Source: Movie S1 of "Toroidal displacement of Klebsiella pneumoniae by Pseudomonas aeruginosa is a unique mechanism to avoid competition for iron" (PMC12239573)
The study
The authors grow the two bacteria alone and together on solid media of different nutrient content, and test which bacterial genes and which medium components affect how they interact on a surface.

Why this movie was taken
It follows the basic spot-on-lawn assay over time. Three plates are shown side by side: left, "Pa Spot (M)", P. aeruginosa alone, 5 µL spotted at the centre of a plain plate; middle, "Kp Lawn (M)", K. pneumoniae alone, spread over the whole plate; right, "Coculture (C)", a P. aeruginosa spot at the centre of a freshly spread K. pneumoniae lawn. M is monoculture, C is coculture. In the paper's assay the strains are PA14 and KPPR1, on 1% agar in 90 mm dishes at 37°C; the medium is probably M9 minimal, but this is not stated for the movie. Greyscale images of whole plates; no fluorescent marker is mentioned. The printed clock runs from 00:00 to 24:00 hours. No scale bar; the dish diameter gives the scale.

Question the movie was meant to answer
How does growth on each plate develop over time, and does the coculture plate differ from the two monocultures, and if so when and where?

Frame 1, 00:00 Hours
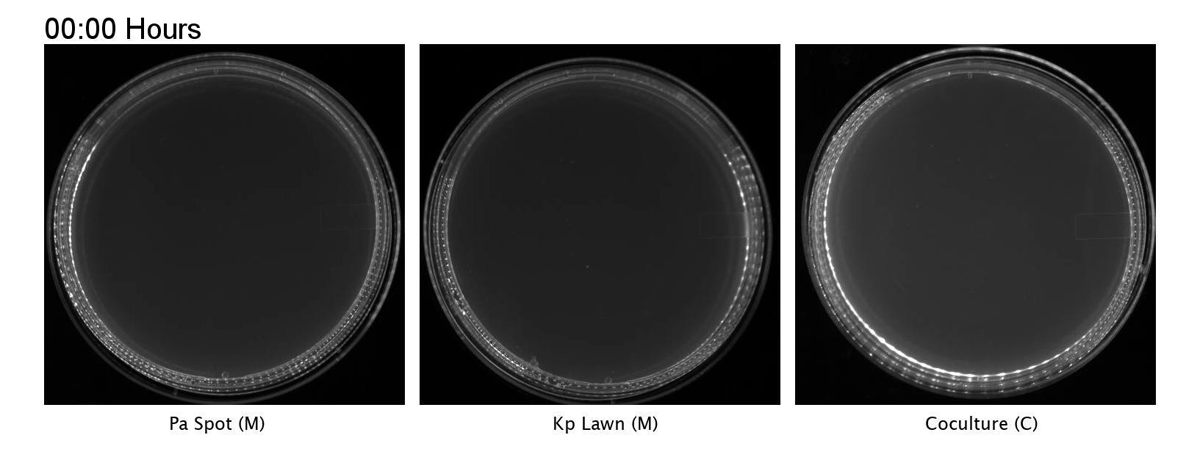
Two bacteria that can share infection sites are starting out on agar, where cells compete for the same diffusing nutrients and are exposed to whatever their neighbours release. K. pneumoniae is non-motile and encapsulated, so a spread lawn should thicken where its cells were deposited. P. aeruginosa has a flagellum and type IV pili and, in other work, secretes siderophores, phenazines, quinolones and rhamnolipid surfactant, many under quorum-sensing control, as well as using contact-dependent type VI secretion. A central spot on a lawn therefore tests whether P. aeruginosa merely holds its place, is overgrown, or inhibits or invades K. pneumoniae. The range of any effect would help separate contact killing from diffusible products or nutrient depletion, and the monocultures show what each species does alone.

At 00:00 neither population has built enough biomass to scatter light: all three agar surfaces are uniformly dark, with no central colony on the P. aeruginosa or coculture plate and no haze on either lawn plate. The inoculated cells are presumably present but too sparse to see, probably adjusting to the surface and the medium before dividing. The coculture is still indistinguishable from the monocultures; its brighter rim is reflection from the dish, not growth.

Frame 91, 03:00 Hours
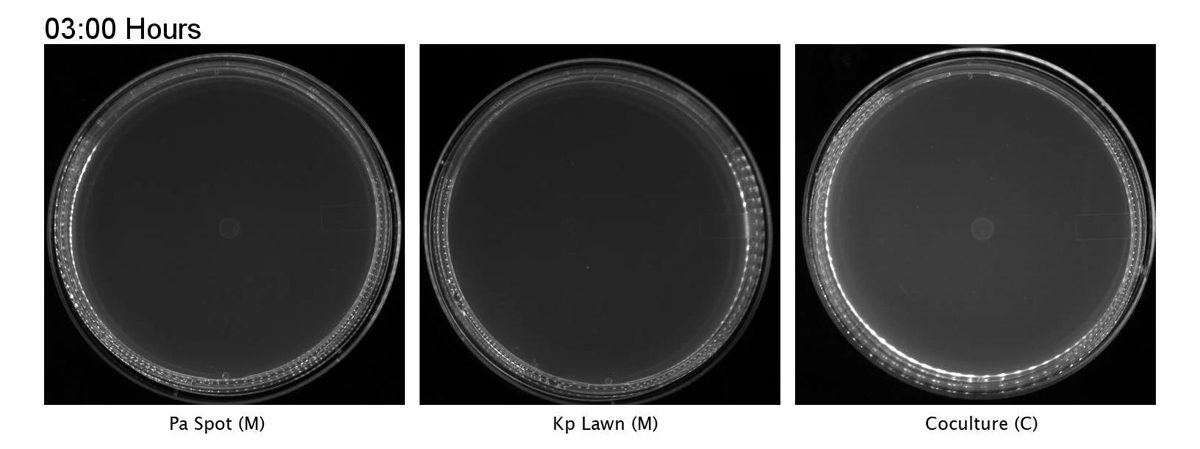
P. aeruginosa has left its lag phase and is now dividing inside the footprint of its original droplet. A faint ring shows on both the coculture and the P. aeruginosa plate by about 01:30, with a hint of it from 01:00. In both the interior then fills in, leaving a pale disc roughly 6 mm across at 03:00. The edge-first pattern probably reflects cells carried to the rim as the drop dried, so that the rim became dense enough to scatter light first; better nutrient supply at the edge could add to this. The disc thickens without widening, so there is no sign yet of surface spreading.

K. pneumoniae shows no clear lawn on either plate, probably because its cells started much sparser per area, so this is not evidence of slower division. The coculture spot is slightly more distinct, but that plate was imaged brighter from the start, so I would not infer stimulation. No clearing surrounds the spot, but without a visible lawn, inhibition could not yet be seen.

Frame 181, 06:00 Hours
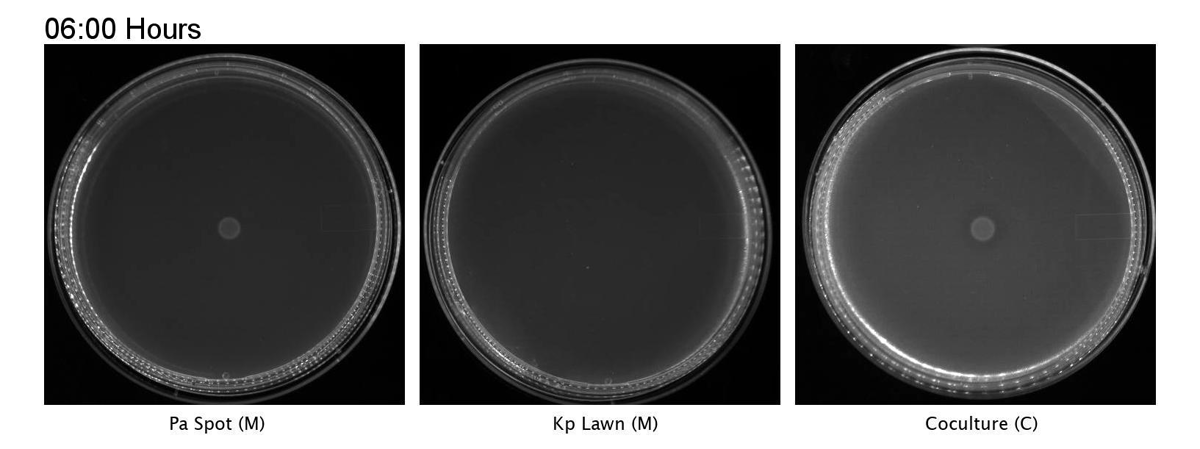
P. aeruginosa keeps thickening almost entirely within its original footprint on both plates. The disc brightens steadily but is still only about 6–6.5 mm wide, so its cells are mainly stacking upward rather than migrating, with no swarming tendrils.

K. pneumoniae is only now approaching visible density: the coculture surface gains a slight haze late in the interval, while its monoculture remains very faint. A crescent between a straight line and the coculture rim brightens ahead of the rest from about 05:00, so part of the lawn was probably seeded more densely there, though moisture could look similar.

The first hint of interaction comes just before 06:00, when a faint dark halo, roughly 1–2 mm wide, surrounds the coculture spot. K. pneumoniae is probably accumulating more slowly there. Since no dense lawn stood there before, this suggests restrained growth rather than lysis, but killing of early cells is possible. That distance exceeds the reach of type VI secretion by a non-spreading colony, so I favour a diffusible inhibitor or local depletion of nutrients or iron. The frames cannot separate these.

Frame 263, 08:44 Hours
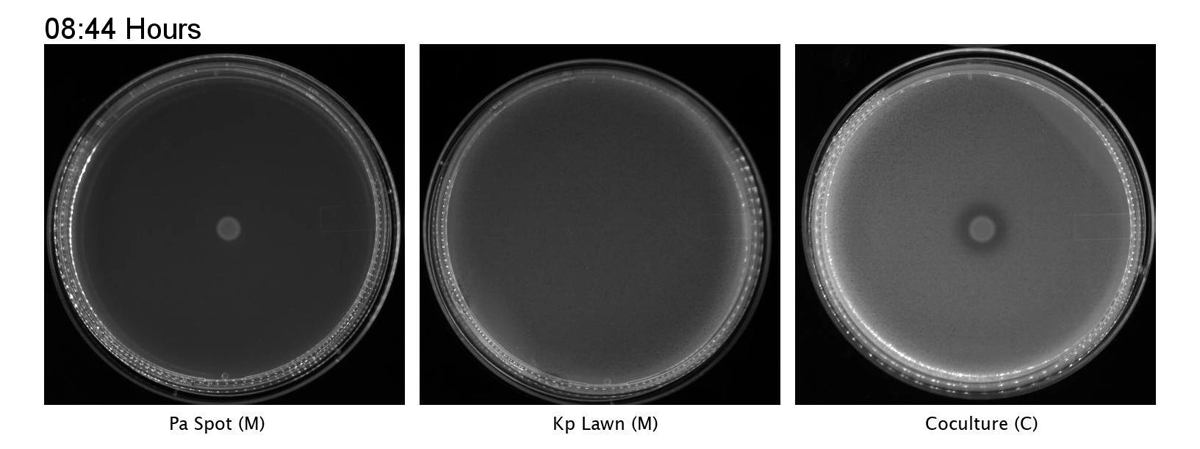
K. pneumoniae is now building a lawn everywhere except around the P. aeruginosa colony, where its growth is held back. Haze rises across both lawn plates, but only the coculture has a central dark zone; the continuous monoculture lawn argues against a general failure to grow at the plate centre. By about 07:00 the zone reaches some 3–4 mm beyond the colony, wider than the faint halo I estimated at 06:00, and then mainly gains contrast as the surrounding lawn thickens. The zone stays close to its earlier darkness, which supports arrest of growth before a lawn formed over clearing of a dense one, though early killing remains possible.

Its soft, symmetrical outer edge suggests a concentration gradient in the agar. The P. aeruginosa colony barely widens on either plate, so its cells are not visibly invading. A secreted inhibitor, such as a phenazine or quinolone, or siderophore-driven iron capture could produce this pattern; local nutrient depletion by the earlier-established colony also remains possible.

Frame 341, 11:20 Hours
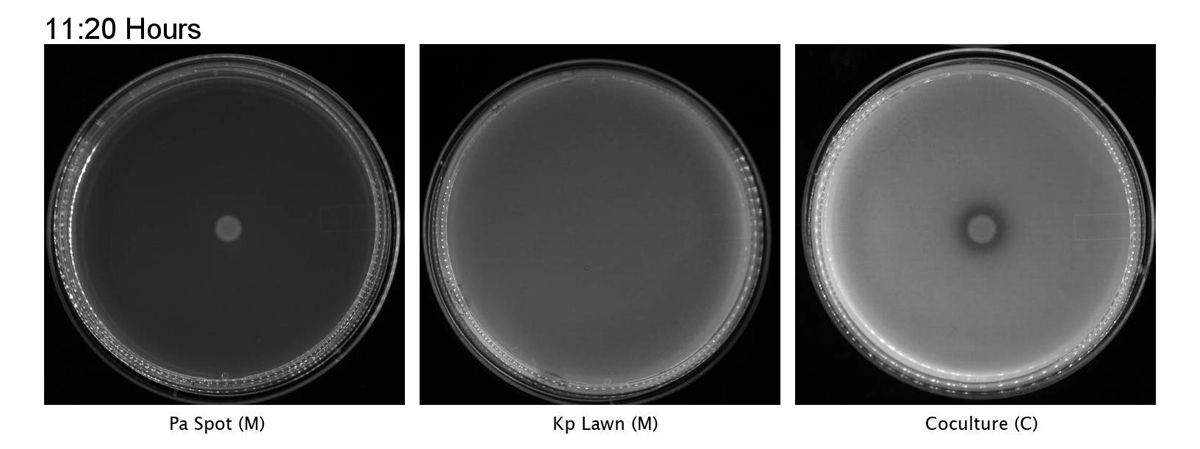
K. pneumoniae is filling in its lawn while the cells around P. aeruginosa remain held back. On both lawn plates the haze brightens and its fine grain smooths out, probably as neighbouring microcolonies merge. The straight-edged crescent near the coculture rim, which had thickened first, stands out less as the rest of the lawn catches up; this fits a more densely seeded strip reaching its limit early, although surface drying could also blur it.

The inhibited zone still reaches about 3–4 mm beyond the colony. It is darkest beside P. aeruginosa and grades outward, and its contrast rises mainly because the surrounding lawn thickens. K. pneumoniae gains only a little haze in the zone's outer half and does not visibly thin at its outer edge, so the effect is sustained but not expanding. Perhaps a diffusible inhibitor falls below an effective level there, or the established lawn tolerates or consumes it; competition for iron or nutrients could set a similar limit.

P. aeruginosa widens slowly, by about 0.4 mm, and equally on both plates, so the colony creeps outward as it would alone and has not moved into most of the space it keeps open.

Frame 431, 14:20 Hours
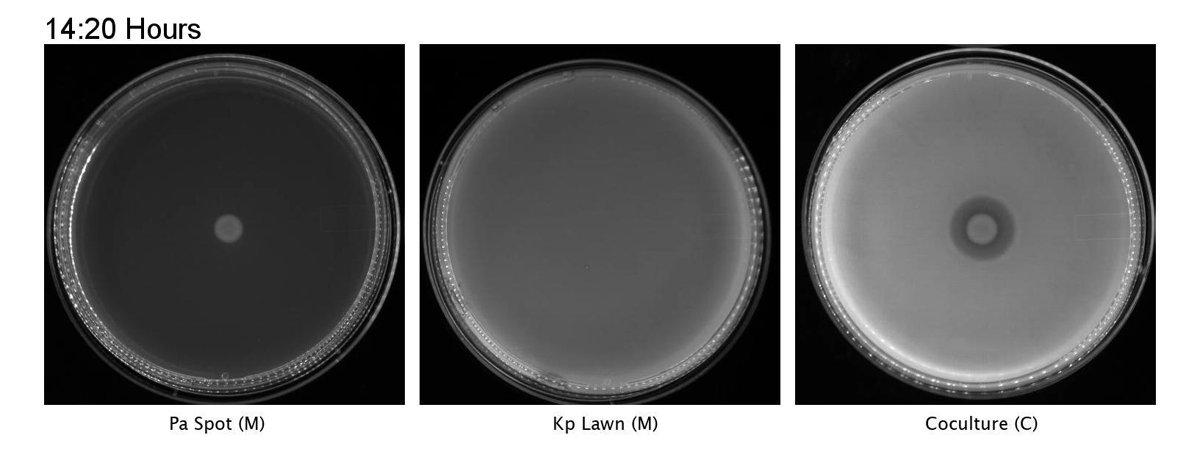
P. aeruginosa now begins to disturb lawn that had already formed, rather than only holding K. pneumoniae back. From about 12:48 to 13:20 the graded rim of the inhibited zone sharpens into a circular boundary. It then advances about 0.5–0.6 mm per hour, reaching about 4.5 mm beyond the colony by 14:20. Just inside the boundary the haze thins only modestly, while the lawn just outside brightens about twice as fast as lawn farther away, and the deficit inside roughly balances the excess outside. K. pneumoniae biomass is therefore probably being shifted outward a short distance, although uneven late growth could add to the contrast. My earlier reading of a non-expanding zone caused mainly by growth arrest no longer covers this phase.

Starvation alone should stop growth without removing lawn. A sharpening front with gain beside loss suggests a spreading fluid such as rhamnolipid or a thin film of invading P. aeruginosa, more than lysis above a threshold dose. Delayed onset would fit quorum-sensing control, which rhamnolipid production requires in other work (PMC3110244), but that is a guess here. The dense P. aeruginosa colony widens by only about 0.5 mm, as its monoculture does, and the monoculture shows no comparable ring, though a transparent film could be invisible there. The K. pneumoniae monoculture remains continuous.

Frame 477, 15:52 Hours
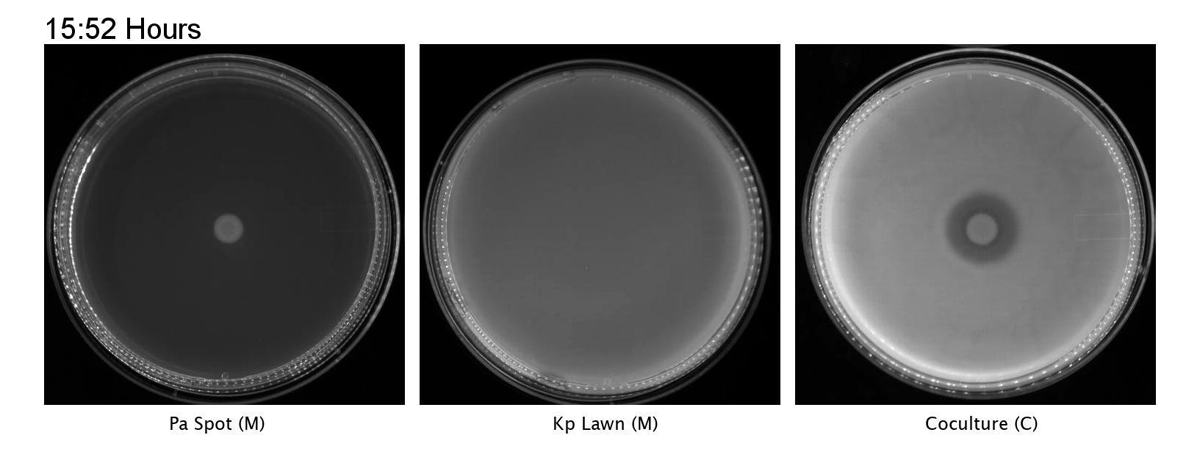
P. aeruginosa keeps driving lawn loss outward: the cleared zone gains roughly 1 mm in radius over 92 minutes, about 0.6 mm per hour, and now reaches some 5–5.5 mm beyond the colony. It stays nearly circular and appears in neither monoculture, so the loss depends on the two species together and has not slowed.

From about 14:40 K. pneumoniae forms a faint pale collar just outside the front. Biomass pushed outward by spreading fluid or invading cells could pile up there, although better-fed border cells or swollen, dying ones could also scatter more light. By 15:52 the collar is broader and less distinct and the edge softer, perhaps because the displaced biomass is spreading over more lawn. Faint dark streaks also begin to show in the distant coculture lawn after about 15:00. Displacement now deserves more weight, but lysis remains possible.

The dense colony is about 8 mm wide, having grown slowly from roughly 6 mm at 03:00; its monoculture has widened at a similar pace, to about 7.6 mm. This ordinary colony growth is far too slow to be the advancing front.

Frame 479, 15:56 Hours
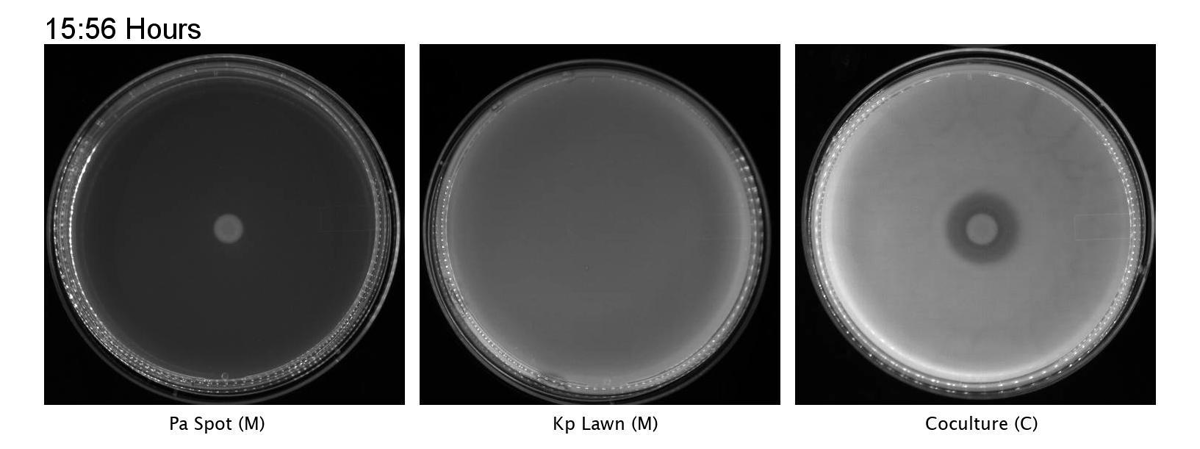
Neither species visibly changes state in these four minutes. The cleared zone in the *K. pneumoniae* lawn still reaches about 5–6 mm beyond the *P. aeruginosa* colony, with the same slightly soft edge, and the colony has not widened. At the earlier rate of 0.6–0.8 mm per hour, the front would move only about 0.05 mm, well below what whole-plate images resolve, so this stillness does not show that clearing has paused. It does argue against a sudden, large-scale collapse of the surrounding lawn at this moment, and fits a gradual process, whether displacement, invasion or lysis.

The *K. pneumoniae* monoculture remains continuous, with only slight tonal shifts no larger than image flicker, so I read no growth or loss there. The *P. aeruginosa* monoculture still shows a compact colony with no visible spreading film.

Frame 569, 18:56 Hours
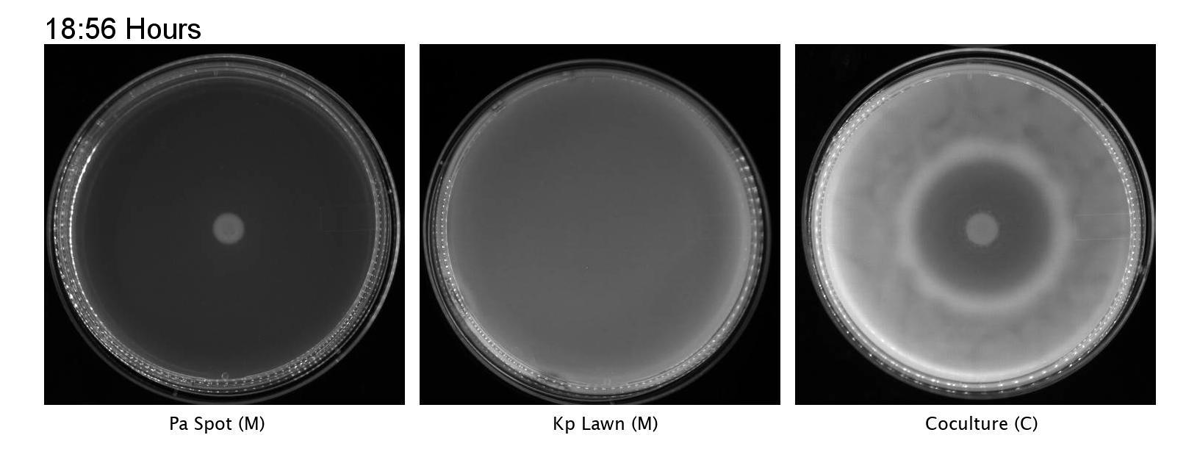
The clearing accelerates sharply, so P. aeruginosa now acts on lawn far beyond its own colony; the steady advance I described at 15:56 did not last. Soon after 16:00 K. pneumoniae begins thinning in a broad band outside the old edge, while a new pale collar rises some 12 mm from the colony. The front moves fastest between about 17:00 and 18:00, at 3–3.5 mm per hour, then slows to about 1.5 mm per hour. It reaches some 13–14 mm beyond a colony that is 8–8.5 mm wide. The slowing could reflect dilution over a growing area.

K. pneumoniae is being carried outward, not only lost. Mottled streaks sharpen in the distant coculture lawn and drift away from the colony all round the plate, at about 0.5 mm per hour from 16:00 and 0.8 by 18:00, while texture in the K. pneumoniae monoculture stays put. At about 16:24 the brightness gained by the collar also roughly equals that lost from the thinning band. Both favour outward flow of the lawn, probably on a surfactant-rich fluid; in the study's companion movie, purified rhamnolipid opens a K. pneumoniae lawn within a minute. Later the collar gains less than the band loses, so lysis may contribute, although a dense lawn may also scatter disproportionately little extra light.

The collar becomes scalloped, and from about 18:00 the coculture colony's edge turns finely uneven, while the monoculture colony stays smooth.

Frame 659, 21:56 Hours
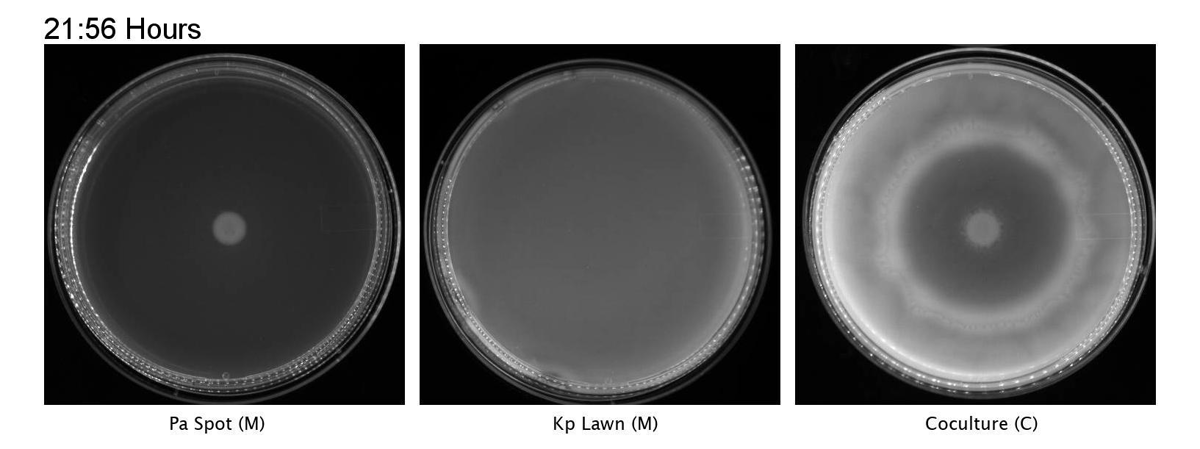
P. aeruginosa keeps clearing the lawn at a steadier 1.3–1.4 mm per hour, so the cleared zone now reaches about 17–18 mm beyond its colony. The K. pneumoniae collar travels ahead of the front, its outer rim moving faster than the clearing, and so broadens from about 6 to 7 mm. Its scalloped outer rim becomes finely beaded from about 20:30, resembling an unstable fluid edge or clumped cells. The mottled lawn beyond the collar still drifts outward at roughly 0.7–0.9 mm per hour until at least 20:30, and much of it is then overtaken by the collar or evens out. Together these favour a spreading, surfactant-rich film that carries biomass along, although swelling and lysis of stressed cells could add to the collar.

The fine projections that began to roughen the coculture colony lengthen into short radial teeth, about 1 mm long by 21:56, and this colony widens to about 9 mm. The monoculture colony reaches about 8.5 mm but stays round, so the lawn or its remains probably promote this spreading, perhaps through released nutrients or a wetter surface. The projections lie far behind the front, so they cannot be driving it; a thin, invisible population still could.

The K. pneumoniae monoculture remains continuous.

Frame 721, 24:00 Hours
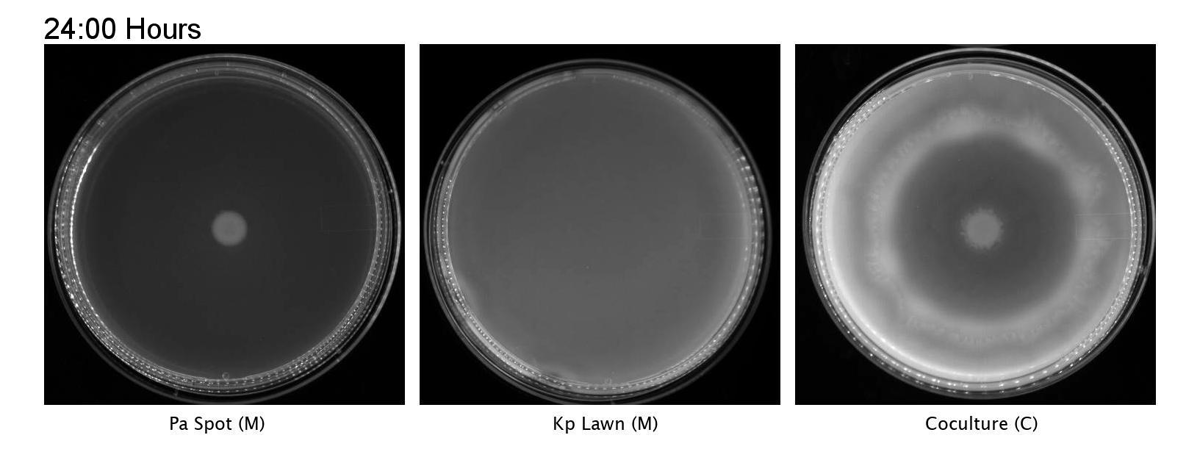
P. aeruginosa is still removing K. pneumoniae lawn at 24:00, and only slightly more slowly. The front gains a little over 2 mm in two hours, about 1.1–1.2 mm per hour against 1.3–1.4 before, and ends roughly 19–20 mm from the colony. Its edge softens, with lawn grading gradually into cleared agar. A product diluted over a growing perimeter, drying agar or a more resistant older lawn could each slow it.

The pale collar keeps pace with the clearing, so it travels outward at a nearly constant width of about 7 mm while its beaded rim bulges unevenly. A band that moves with the front, after distant lawn was seen drifting outward, fits biomass carried by an unstable, spreading fluid; rigid bulldozing explains the graded inner edge less well, and cells swelling before lysis remain possible.

The coculture colony's toothed margin advances a further 0.3 mm or so, to nearly 10 mm across, while the monoculture colony stays round at just under 9 mm and the K. pneumoniae monoculture stays continuous. Over the day, K. pneumoniae was first restrained near P. aeruginosa, then removed from established lawn after about 13 hours, only in coculture. Cell death, the responsible product and thin-film invasion remain unproven here; sampling the cleared zone for viable cells and testing secretion mutants would separate them.

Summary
Two bacteria share an agar surface, where *P. aeruginosa* first restrains *K. pneumoniae* and later removes its established lawn, largely, it appears, by carrying it outward. *P. aeruginosa* becomes visible at about 01:30 on both plates and thickens within its droplet footprint, while the *K. pneumoniae* lawn is clear only after about 06:00. A dark halo appears around the coculture colony just before 06:00 and reaches 3–4 mm by about 07:00, probably through a diffusible inhibitor or through depletion of iron or nutrients. From about 12:48–13:20 its edge sharpens and crosses lawn that was already visible, at roughly 0.6 mm per hour, with lawn thickening just outside as it thins inside. Soon after 16:00 lawn thins in a broad band ahead of the old edge; the front reaches 3–3.5 mm per hour at 17:00–18:00, then slows to 1.1–1.5 mm per hour, ending 19–20 mm from the colony at 24:00. A pale collar of altered lawn travels ahead, and lawn beyond it drifts outward. The dense colony grows only from about 6 to nearly 10 mm, so a spreading product or an unseen thin film of *P. aeruginosa* must act at a distance.

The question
The movie clearly answers when and where the plates differ, and partly how. Alone, *P. aeruginosa* forms a round colony that widens slowly from about 6 to 9 mm, and *K. pneumoniae* forms a continuous lawn that thickens and persists to 24:00. Coculture differs from about 06:00, beside the colony; the 08:44 frame shows this restrained growth plainly. By 14:20 established lawn is being disturbed, and the 18:56 and 24:00 frames show clearing far beyond the colony, with no counterpart in either monoculture. From about 15:30 the distant coculture lawn shifts outward on all sides, reaching about 0.8 mm per hour, while the *K. pneumoniae* monoculture does not move. This supports displacement as a main cause. One plate per condition is shown, and the coculture plate was imaged brighter, so lawn densities cannot be compared directly. Loss of opacity does not prove death; some lysis and thin-film invasion remain possible.

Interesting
Inhibition and clearing may be separate processes. The halo holds at 3–4 mm for hours before a sharp front starts, then accelerates soon after 16:00. Two products, or one crossing a threshold, could explain this. Rhamnolipid is the leading candidate for clearing: in the study's second movie a drop of purified rhamnolipid opens branching gaps in a *K. pneumoniae* lawn within a minute, and in other work PA14 rhamnolipids disperse other species' biofilms with little killing (PMC6170446). I am confident of the phases, less so of the product. Test quorum-sensing, phenazine, siderophore and rhamnolipid mutants, timing each phase separately.

The pale collar moves ahead of lawn loss and becomes scalloped, then beaded. Its early gain in brightness matches the loss behind it and the lawn ahead is moving, so displaced biomass on a surfactant-driven fluid is the best reading; later it gains less than is lost, so *K. pneumoniae* swelling or lysis could contribute. Image labelled strains with a viability dye across it, and compare capsule mutants.

The coculture colony grows short radial projections from about 18:00, whereas its monoculture stays round. Nutrients from lost lawn, or a wetter surface, may promote motility. The difference is visible, but its cause is a guess. Add *K. pneumoniae* lysate to *P. aeruginosa* alone, test flagellum and pilus mutants, and plate samples from the cleared zone for both species.

